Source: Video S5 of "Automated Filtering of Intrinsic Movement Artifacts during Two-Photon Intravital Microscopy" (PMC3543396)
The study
The authors wrote an ImageJ macro for processing two-photon movies of living mice, in which breathing, heartbeat and muscle or vessel tone can move the tissue. They test it on brain, spinal cord, sciatic nerve and gut.

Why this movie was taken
It is the gut test of the macro's x-y alignment. The myenteric plexus of the exposed distal ileum, held between a steel washer and wet gauze, was filmed in a CX3CR1-eGFP mouse. Green: eGFP-expressing cells (the paper does not name the gut cell type). Red: Texas Red-dextran injected into a tail vein, labelling blood vessels. Blue: second harmonic generation, a label-free signal. Left: original recording. Right: the same recording after affine alignment, which can shift, rotate, shear and rescale each whole frame. White cross and circle: marks for one cell in the centre and one in the periphery of the field. Frame interval, duration and scale are not given for this movie (the study used 2.5 to 15 frames per second).

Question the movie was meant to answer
How do the positions of the marked cells behave over time in each panel?

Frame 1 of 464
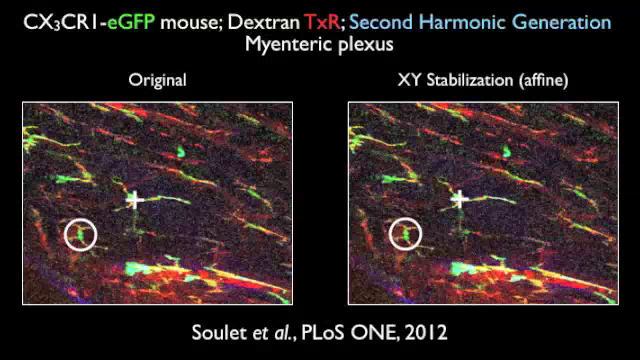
The outer wall of the ileum is a contractile sheet in which immune cells, vessels and nerves all ride on smooth muscle. The myenteric plexus lies between the circular and longitudinal muscle layers and coordinates their contractions; in other work, pacemaker cells (interstitial cells of Cajal) set a slow rhythm, and breathing adds passive displacement. The eGFP cells are probably muscularis macrophages, which express CX3CR1 and in other studies exchange signals with enteric neurons. The neurons themselves are unlabelled here.

At this starting moment, the cell under the cross extends several thin processes, one much longer than the rest, as a resident, tissue-sampling macrophage would. Many other eGFP cells are slender and share the oblique course of dextran-filled small vessels, probably following the muscle fibres, while one compact cell shows no clear branches. Brighter eGFP cells line a broader dextran-rich band, likely a larger vessel or vessel bundle. Where eGFP and dextran overlap, cells may hug vessels or have taken up dextran; one plane cannot decide. The weak second harmonic signal probably comes from collagen.

The test is whether the central and peripheral marked cells move together as the gut moves, so that one whole-frame affine correction can hold both. Both cells start on their marks in each panel, and motion cannot yet be judged.

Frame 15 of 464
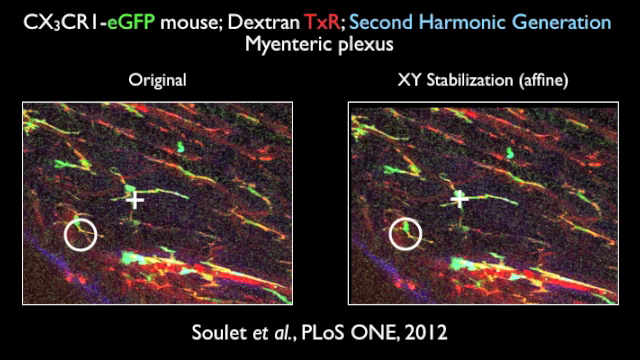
The gut wall, still until frame 11, is starting to move and deform. In the original recording, cells, vessels and the second harmonic band shift together toward the upper edge. The whole tissue must be carrying them, since macrophages crawling independently would not share one direction. The displacement is graded: by frame 15 the circled cell has moved furthest, almost one circle radius, the central cell about half as far and the compact eGFP cell beyond it less still. Local muscle shortening would produce such a gradient. The authors label the motion of this same field peristaltic in their Video S1, but nothing here reports muscle activity, so breathing against the holder stays possible.

The plane probably changes as well: the second harmonic band, perhaps collagen, sharpens while a nearby dextran-filled vessel fades, suggesting the wall tilts or moves in depth.

After alignment, the central cell stays close to its cross and the circled cell remains inside its circle but slightly displaced, so the affine correction removes most, not all, of the motion.

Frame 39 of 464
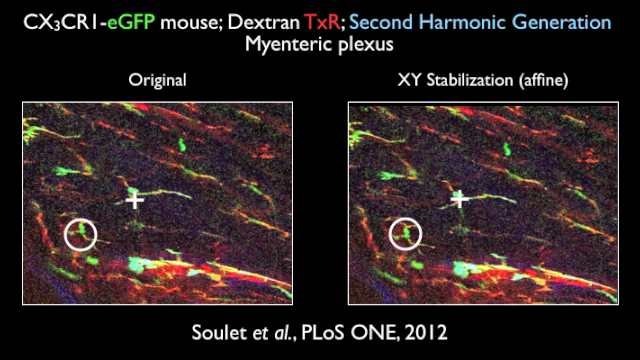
The gut wall relaxes partway toward its resting position, and its lower part has just begun a new sideways shift. In the original recording, the circled cell drifts steadily back into its circle, recovering about half of its first displacement by frame 36, while the central cell recovers about a quarter of its smaller one. The return is much slower than the onset, as muscle shortening and slow relaxation might produce, though passive recoil is possible. At frame 39 the circled cell and large vessel have also moved sideways.

The wall returns in depth or tilt too: the second harmonic band dims, the faded dextran-filled vessel sharpens again, and a slender eGFP cell emerges beside it. Alignment keeps both marked cells close to their marks but cannot undo focus changes.

From frame 26, rounded eGFP bodies travel while their branched neighbours barely move. One steps from near the circle toward the bright cells on the large vessel by frame 29. Others lie on that vessel at frame 32, and one of them reaches the same bright cells by 39 from the opposite side, as a new body appears near the circle. Tissue drift cannot do this; they are probably eGFP monocytes in blood vessels.

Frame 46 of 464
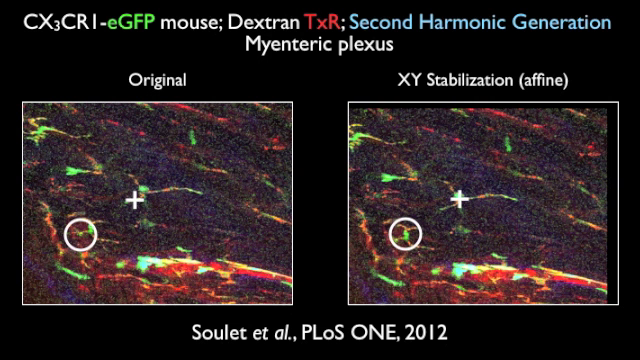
The gut wall is pulled again, this time mostly sideways, completing the shift that began at frame 39. The original recording shows the central, circled and compact eGFP cells all moving toward the right edge by similar amounts; the central cell leaves its cross and the circled cell sits against its circle. The compact cell and the small vessels around it, which moved least in the first stroke, now also move upward most. This different direction and gradient fits a simple repeated stroke less well, and probably reflects another muscle region or layer pulling. Small vessels and eGFP cells near the compact cell dim, suggesting tilt or depth change.

Because much of this motion is shared, alignment keeps both marked cells near their marks, but the compact cell retains a small upward offset.

The rounded eGFP body near the circle advances steadily toward the bright cells on the large vessel, even after alignment, by about one body diameter at each new image (the recording renews only every three or four frames). That strengthens the monocyte idea: probably a cell rolling or carried in slow flow, though its speed is unknown.

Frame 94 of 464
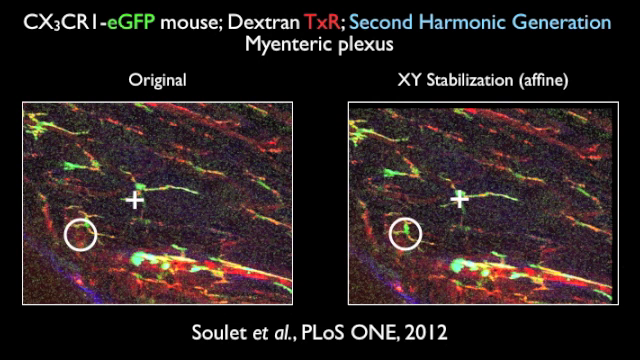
The gut wall now holds a sustained, shifting displacement, with two smaller upward pulls on top. In the original recording, the first comes by frames 56 to 60, then the circled side relaxes slowly between 70 and 87, and the second arrives at 91 to 94. Both move the circled cell and its branched neighbours most and the far-side vessels hardly at all, the gradient of the first stroke. About half the sideways pull eases meanwhile. Recurring muscle shortening on lasting tone would fit, though the holder could contribute. The second harmonic band strengthens at 94 as the slender eGFP cell nearby fades, again suggesting tilt or depth change at that edge.

The compact eGFP cell moves by itself. Between frames 50 and 70 it lengthens and advances about one cell length past its stationary neighbours; at 74 a similar elongated body lies farther on, on a broad dextran-filled vessel, and by 77 it is gone. It is probably a motile monocyte-like cell that joined the flow, although the step into the vessel is not seen.

The advancing rounded body reaches the bright cells on the large vessel by frame 53, and another body appears farther along that vessel from 84, brightening by 94. Alignment keeps both marked cells near their marks.

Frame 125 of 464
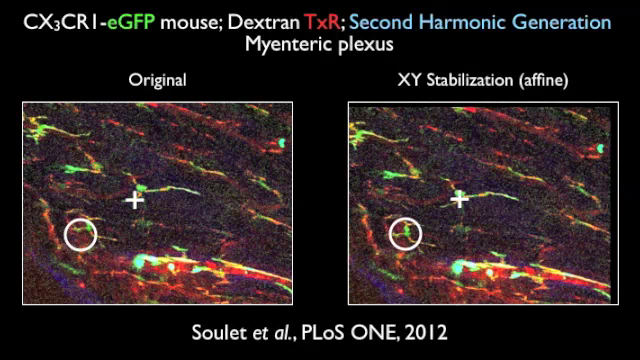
The gut wall now settles into a near-steady offset: no new stroke pulls it, yet it does not return to rest. In the original recording, the central cell stays above and beside its cross and the circled cell stays near the upper rim of its circle, with only a slight drift back, as sustained muscle tone or a lasting shift in the holder would give. After alignment both cells sit close to their marks. The lower edge does relax in depth or tilt: the second harmonic band weakens from frame 99 while the slender eGFP cell returns beside it, repeating their earlier opposite changes.

A compact, bright eGFP body appears at frame 122 on small dextran-filled vessels at the far side of the field, among stationary neighbours and in both panels, so lateral drift cannot explain it. It turns in place by 125, probably a monocyte pausing in a vessel. On the large vessel, the rounded body that brightened at frame 94 stays fixed, probably adherent. A second body appears beside it at 111 and moves step by step to the bright cells at the vessel's end, merging with them by 125. One cell holds while another passes, so arrest is individual rather than a general stop in flow.

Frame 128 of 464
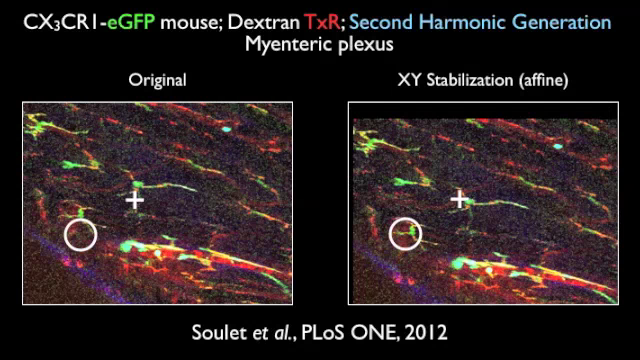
The gut wall is caught in the middle of a new upward pull. In the original recording, the circled cell leaves its circle and the large vessel shifts about as far, while the central cell and the branched cells nearest the upper edge barely move. The shift grows from the first to the last scanned lines, much the same on both sides of the field. So the apparent lead of the lower edge is probably motion starting while this image was being scanned (line-by-line scanning can distort a single frame in other two-photon work, PMC7187339), rather than a contraction beginning there. The second harmonic band strengthens as the slender eGFP cell beside it vanishes, repeating the earlier tilt or depth change. Peristaltic shortening, the authors' label for this field's motion in Video S1, is plausible.

This time alignment trades one error for another: the large vessel and circled cell stay near their places, but the central cell is pushed below its cross, because one whole-frame correction cannot fit tissue recorded before and during the pull.

The compact eGFP body has travelled far past its neighbours, along a dextran-filled vessel, in both panels. This strengthens the idea of a blood-borne monocyte. The rounded body on the large vessel instead shifts with the vessel, as an adherent cell would.

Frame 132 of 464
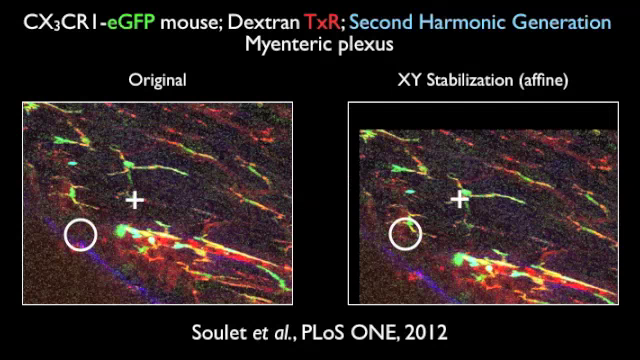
The gut wall completes the pull that was caught partway at frame 128. In the original recording, the central cell now rises well off its cross and slightly sideways. The circled cell moves about as far and is completely outside its circle, while the large vessel, already displaced, shifts somewhat less. The later arrival of the centre probably reflects scan timing, so a wave spreading through muscle is not shown. The finished stroke is truly graded, however: the circled cell has moved about two circle radii since frame 125, twice as far as the far-side vessels. Local shortening on the circled side would stretch or drag the wall this way, although a breath or slip is possible. The second harmonic band narrows and two more processes of the central cell come into view, so depth or tilt changes too.

Alignment's error has switched: the central cell returns close to its cross, but the circled cell sits near its circle's upper rim.

A compact bright body appears near the circled cell, as the earlier one disappears from its last position. They need not be the same cell. Both also appear in the second harmonic channel, perhaps through eGFP bleed-through, so monocyte identity remains probable. The rounded body still rides with the large vessel.

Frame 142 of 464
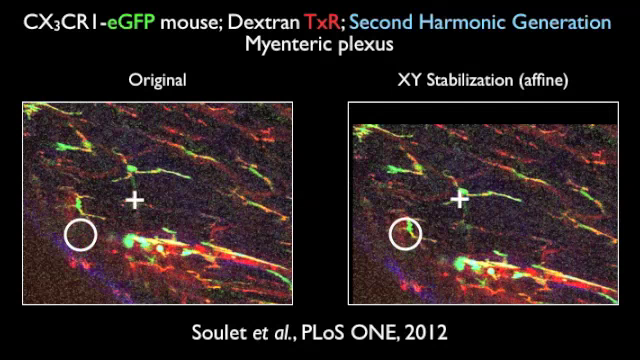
The gut wall holds its new position briefly, then starts to relax. In the original recording, the marked cells barely move until frame 135. By frame 142 the circled cell, the branched cell beyond it and the large vessel have sunk about twice as far as the central cell, and the far-side vessels least. Each region therefore gives back roughly a fifth to a third of what it gained, so the stroke unwinds along its own gradient rather than from one edge. The release takes several images where the pull took two, as slow muscle relaxation would, though passive recoil after a breath or slip would look similar.

Depth or tilt changes even during the pause: a thin, curved dextran-filled vessel emerges beside the central cell.

As the uneven displacement shrinks, alignment improves: the circled cell settles inside its circle while the central cell stays near its cross.

The compact body near the circled cell is gone by frame 135 while its neighbours remain, consistent with a monocyte carried off in blood, but a focus change could also hide it. The rounded body still rides with the large vessel.

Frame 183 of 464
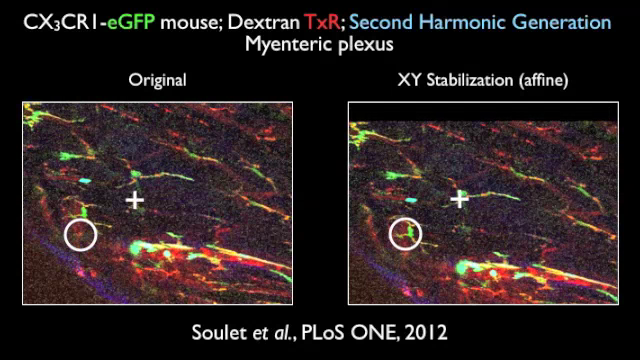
The gut wall continues its slow release but stalls short of rest. In the original recording, the circled cell and large vessel sink back faster than the central cell, mostly by frame 146. The circled side then settles a little further with some sideways creep, leaving the circled cell just above its circle and the central cell off its cross. Residual muscle tone or a lasting shift in the holder could hold this offset. Near the second harmonic band, a dextran-filled vessel sharpens as the wall returns in depth or tilt. Alignment keeps both marked cells close to their marks, so the remaining motion is mostly shared.

Cells move against this steadier tissue. A rounded body beside the circle at frame 156 lies short of the bright cells at 159, reaches them at 163 and fades there by 170, repeating the route seen earlier; a separate compact body below the large vessel at 163 is gone by 166. At frame 176 a short streak lies on the curved dextran-filled vessel, and by 183 a bright body sits along the same course. That location favours monocytes in flow, the streak probably being a fast cell smeared by scanning. The rounded body on the large vessel stays put, probably adherent.

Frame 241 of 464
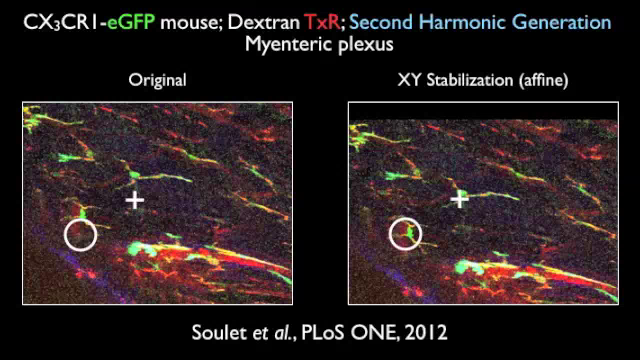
The gut wall is now nearly quiescent but still held away from its starting position. In the original recording, the circled cell stays just above its circle and the central cell above its cross, with only slight sideways creep. Steady muscle tone or a lasting shift in the holder would explain an offset with no new stroke. Regular breathing leaves no obvious rhythmic displacement here, so breathing alone is a weaker explanation for the earlier large strokes. Alignment keeps both cells close to their marks. Late in the interval the thin vessel beside the second harmonic band fades, so slow tilt or depth change probably continues at that edge.

Cell traffic continues. The bright body on the curved vessel is gone by frame 187, and bodies between the circled cell and the large vessel at 187 to 190 reach the bright cells by 194. The rounded body, long retained on the large vessel, now lets go: from frame 190 it shifts step by step toward the same bright cells, lying beside them at 200 and merging by 204. Its adhesion was temporary, and it travels against the direction of the first bodies toward the same end point. Two vessels may therefore meet there and leave the focal plane. A fuller cluster from 238 to 241 could be another arrival.

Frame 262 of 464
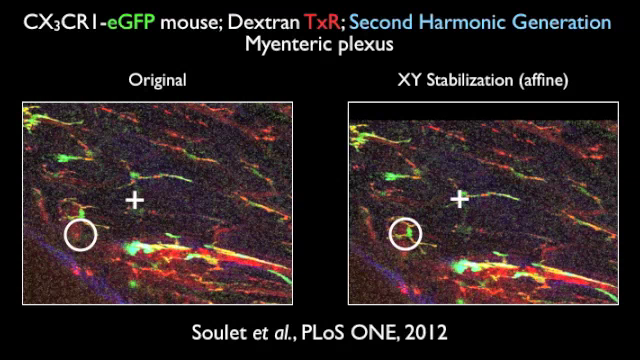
The gut wall stays quiet in-plane but keeps changing in depth or tilt. In the original recording, both marked cells hold the same offsets from their marks, so muscle tone or a lasting holder shift remains steady, and alignment keeps both close to their marks. Meanwhile the second harmonic band widens and strengthens, the dextran-filled vessel beside it becomes clearer again, and some thin processes of the central cell fade. Earlier, the band and its neighbours mostly changed in opposite directions; both strengthening now suggests a different tilt, not a simple replay of the earlier strokes.

A faint eGFP body lies beside the circled cell at frames 248 to 251, then just short of the bright cells on the large vessel at 255, and merges with their outline by 259. This repeats the earlier route, probably a monocyte following a vessel. A compact body appears below the large vessel at 262, but whether it is the same cell is unknown. The lobe seen at 241 is lost by 248, so that contact was brief or left focus.

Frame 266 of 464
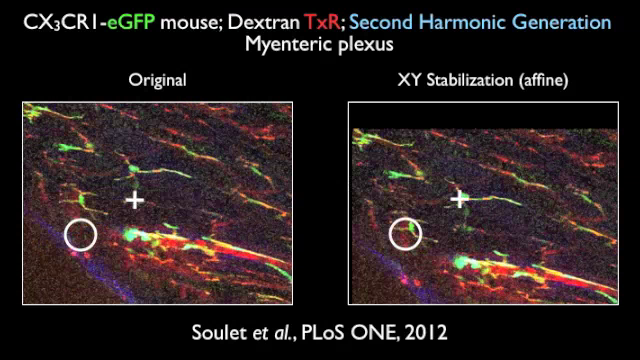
The gut wall is pulled again, ending its quiet phase within one or two new images, and this image again catches the pull in progress. In the original recording, the circled cell rises clear of its circle and the large vessel moves almost as far, while the central cell rises less than half that distance, from an offset it already held. Two small dextran-rich spots near the second harmonic band, in the last scanned lines, move furthest. As at frame 128, the shift grows with scan order, so the lower edge probably only seems to lead. A return of the same upward pull fits another muscle contraction on top of sustained tone, though a breath against the holder is still possible. The spots no longer overlie the band, so that edge may tilt or its layers shift against each other.

Alignment holds the central cell beside its cross and the circled cell high inside its circle, avoiding the overcorrected centre of frame 128.

The compact eGFP body below the large vessel is gone. A rounded body appears on that vessel, near where the adherent one had sat before frame 190. It is probably another monocyte arriving, although the depth change makes a focus effect possible.

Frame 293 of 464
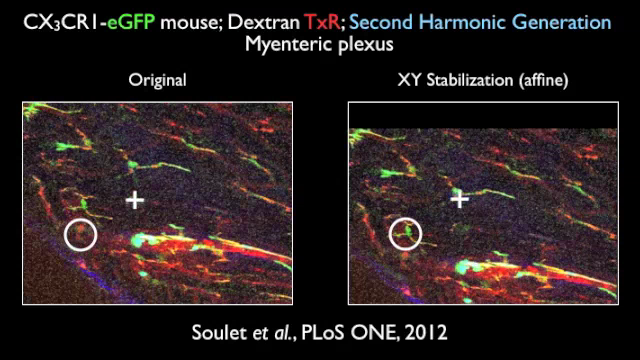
The gut wall completes a second large stroke and releases it slowly. By frame 271 the central cell has risen well off its cross, catching up with regions that the previous image had recorded later in its scan. In total the circled cell has risen about one and a third circle radii, the central cell about two thirds as far and the far-side vessels half or less, the same gradient as the stroke that began at frame 128. The tissue holds until about frame 275, then the circled side sinks fastest. Such a repeated gradient, hold and slow release favours recurring muscle contraction over a chance slip, though a deep breath remains possible.

Depth or tilt also recovers: the central cell's thin processes fade and a dextran-filled vessel near the second harmonic band sharpens. Alignment fails at the peak, with the circled cell at its circle's upper rim and the central cell above its cross at 271; by 293 the circled cell is inside again.

The rounded body first seen on the large vessel at 266 moves step by step to the bright cells, merging by 279, so it was a travelling cell, not a focus change. A compact body enters at the far side by frame 272, reaches small vessels at 279, turns by 283 and is gone by 286, probably a monocyte pausing briefly where one paused at 122 to 125. Another appears below the large vessel by 293.

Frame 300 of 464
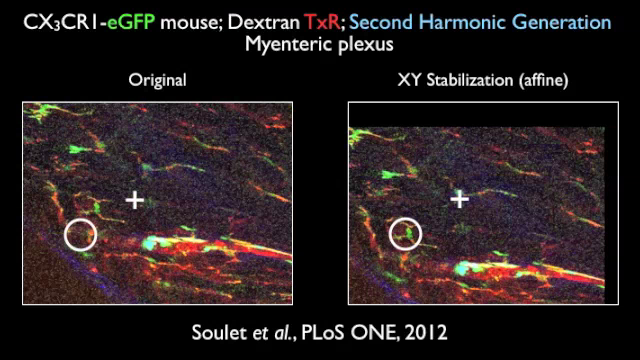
The gut wall is pulled sideways again, as at frame 46, before its vertical release has returned it to rest. In the original recording, the central cell, circled cell and large vessel all travel toward the right edge by similar distances over seven frames, sinking only slightly. This nearly rigid movement, unlike the graded strokes, suggests a pull from outside the field, perhaps another muscle region, though breathing or holder slip would also fit. Because the motion is shared, alignment keeps the circled cell inside its circle and the central cell just above its cross.

Depth or tilt changes too, mainly by frame 300: the central cell's body and long process dim, the second harmonic band weakens, and a slender eGFP cell emerges beside it, repeating their opposite changes. In-plane alignment cannot recover the dimmed cell.

The compact bright body below the large vessel is gone by frame 297 while a fainter neighbour remains, consistent with a monocyte moving on, though focus loss could hide it.

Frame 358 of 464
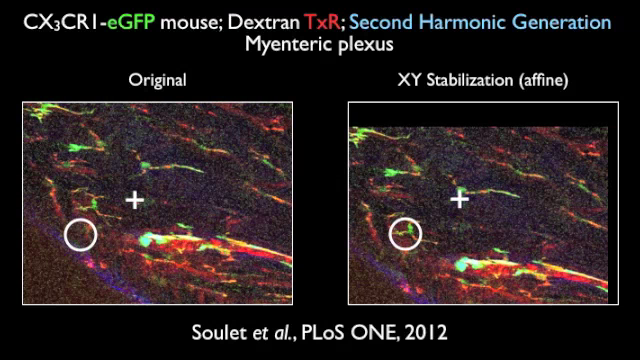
The gut wall makes a smaller upward pull between frames 307 and 314, then sinks back slowly, keeping the sideways offset from frame 300. In the original recording, the circled cell and the branched cell beyond it rise most, by more than half a circle radius, the large vessel less, the central cell less again and the far-side vessels hardly at all: the gradient of the earlier upward strokes. The circled cell and vessel then sink only partway while the central cell stays high, so residual muscle tone is plausible, though a lasting holder shift would fit. Alignment keeps the circled cell inside its circle and the central cell just above its cross.

The central cell's body and thin processes return by frame 319, confirming that its dimming was focus loss. The second harmonic band strengthens as the slender eGFP cell beside it vanishes, again suggesting tilt.

A compact body beyond the circled cell at frame 303 is gone by 307, probably a cell in flow. A rounded eGFP body short of the large vessel's bright cells at 310 reaches them by 317 to 320. A second starts farther back at 327 and advances through 331 and 334 to the same cells, fading there by 348. These are probably successive monocytes in one vessel; they may slow beside the bright cells or simply pass out of focus where the vessel dives.

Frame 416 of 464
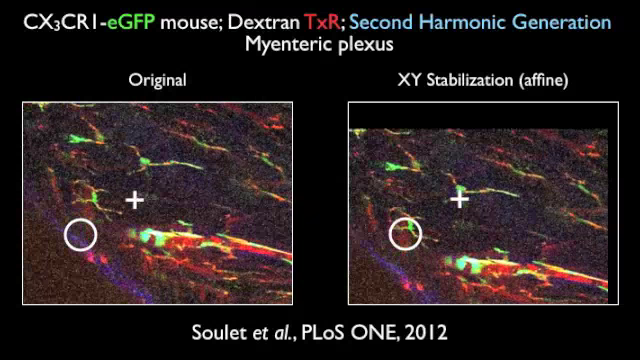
The gut wall stays almost quiet on its sustained offset, apart from a small sideways nudge around frame 375, and is pulled upward again between frames 410 and 413. In the original recording, the bright branched eGFP cell nearest the top of the field rises most, by about three quarters of a circle radius. The circled cell rises less, the central cell and large vessel less again and the far-side vessels barely. The stroke is therefore again strongest on the circled side of the field. By frame 416 the circled cell and large vessel are already sinking while the top branched cell is at its peak, so this single image exaggerates the difference between them. A brief contraction of the same stretch of muscle is plausible, although breath or holder slip is possible. The second harmonic band broadens and the vessel beside it fades, so that edge also tilts or changes depth.

Alignment keeps both marked cells near their marks, but the bright branched cell still rises, so two good marks do not mean the whole field is corrected.

Cells converge on the large vessel's bright cells from both sides. A rounded body on the vessel at frame 406 moves up to them and becomes a lobe by 413 to 416, while a second advances from near the circle at 410 to lie just short of the cluster at 416. Both are probably monocytes in vessels that meet there.

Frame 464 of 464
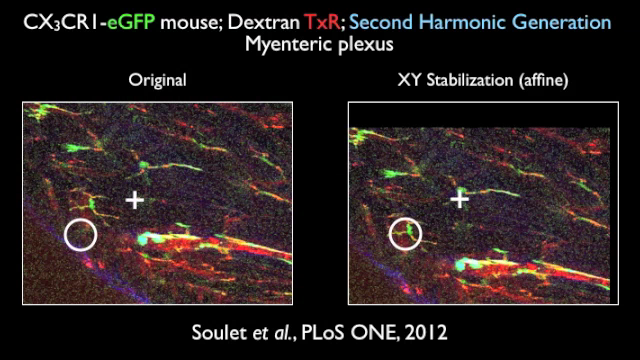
The gut wall releases its last pull quickly and then lies almost still, away from where it began. In the original recording, most of the fall happens by frame 424: the bright branched eGFP cell that rose most falls furthest, the circled cell less, and the large vessel and central cell least. This reversal is faster than earlier slow releases, so a brief muscle twitch or a breath fits better than slow relaxation. Both marked cells end about two circle radii above where they began and somewhat sideways, as lasting tone or holder shift would leave them.

After alignment the circled cell stays inside its circle, the central cell just above its cross, and the branched cell sinks back. The correction thus holds both marked cells despite lasting displacement, but misses uneven motion during strokes.

Traffic continues on the steadier wall. The lobe on the large vessel keeps its place until frame 430, then joins the bright cells at 434 and is gone by 437. A rounded body near the circle at 437 advances at each new image, reaches the bright cells at 447 and is gone by 451. Cells approach from either side and none is seen moving away, so these are probably monocytes passing through a vessel junction that leaves the focal plane, rather than cells known to touch the bright ones. A compact body near the field edge at 430 to 433 is gone by 434, perhaps a cell in flow.

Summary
The ileal wall carries its resident eGFP cells, probably muscularis macrophages, and its vessels along whenever it is pulled. Only frame numbers give timing, and the picture renews only every three or four frames. After a still start, upward pulls came at 12–15, 56–60, 91–94, 128–132, 266–269, 310–314 and 413. All moved the circled side of the field most and the far-side vessels least; the two largest are 128–132 and 266–269. Nearly rigid sideways pulls came at 39–46 and 293–300. Releases were mostly slow and incomplete, so upward displacement built up between frames 94, 183 and 293, then remained similar at 464. The second harmonic band and nearby cells also changed focus, suggesting tilt or depth movement. The authors label this field's motion peristaltic in their Video S1. Branched eGFP cells kept their places, while rounded eGFP bodies, probably monocytes, travelled to the bright cells on the large vessel from two sides. One compact cell moved about its own length before disappearing at a vessel (50–77).

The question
In the original recording, both cells start on their marks and end about two circle radii above them, also shifted sideways, with uneven movement during strokes. After alignment, both stay close: the circled cell usually remains inside its circle, and the central cell ends just above its cross. The main failures come during strokes: the central cell is pushed below its cross at 128, when the image was scanned mid-pull, and the circled cell reaches its upper rim at 132–135 and 269–272. The movie answers clearly for these two cells, but only partly for the field: a branched cell still moves at 416, and focus changes remain uncorrected.

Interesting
First, seven upward strokes share one spatial gradient but come at irregular intervals, and displacement accumulates. Recurrent contraction on lasting tone is plausible, with moderate confidence, and agrees with the authors' label; breathing or holder slip could still contribute. The edge that seems to lead at 128 and 266 is probably scan timing, so no travelling wave is shown. Faster or line-timed imaging, with respiration and muscle calcium recorded together and then a calcium-channel blocker such as nicardipine, would help separate these.

Second, rounded eGFP bodies advance about one body diameter per image along a route from the circled cell (for example 39–53, 156–163, 327–344, 437–447) and from the opposite side (111–125, 190–204, 266–279, 406–434), and vanish at the same bright cells. Two vessels probably join there and leave the plane. At the study's stated frame rates this would be far faster than monocyte crawling in venules elsewhere, about 10 µm per minute (PMC8485030), so flow or rolling is likelier, but this movie's interval is unknown. One body stayed adherent from about 94 to 190 while others passed. Volume imaging with Ly6C and endothelial labels could test cell type and path; blocking adhesion molecules would test the arrest.

Third, branched eGFP cells keep their arrangement through repeated strokes, and the central cell's processes return after focus loss. They may be anchored to muscle, nerves or matrix, though this is a guess and the movie may be too short to show crawling. Volume imaging with nerve and matrix labels, over longer periods, could test it.

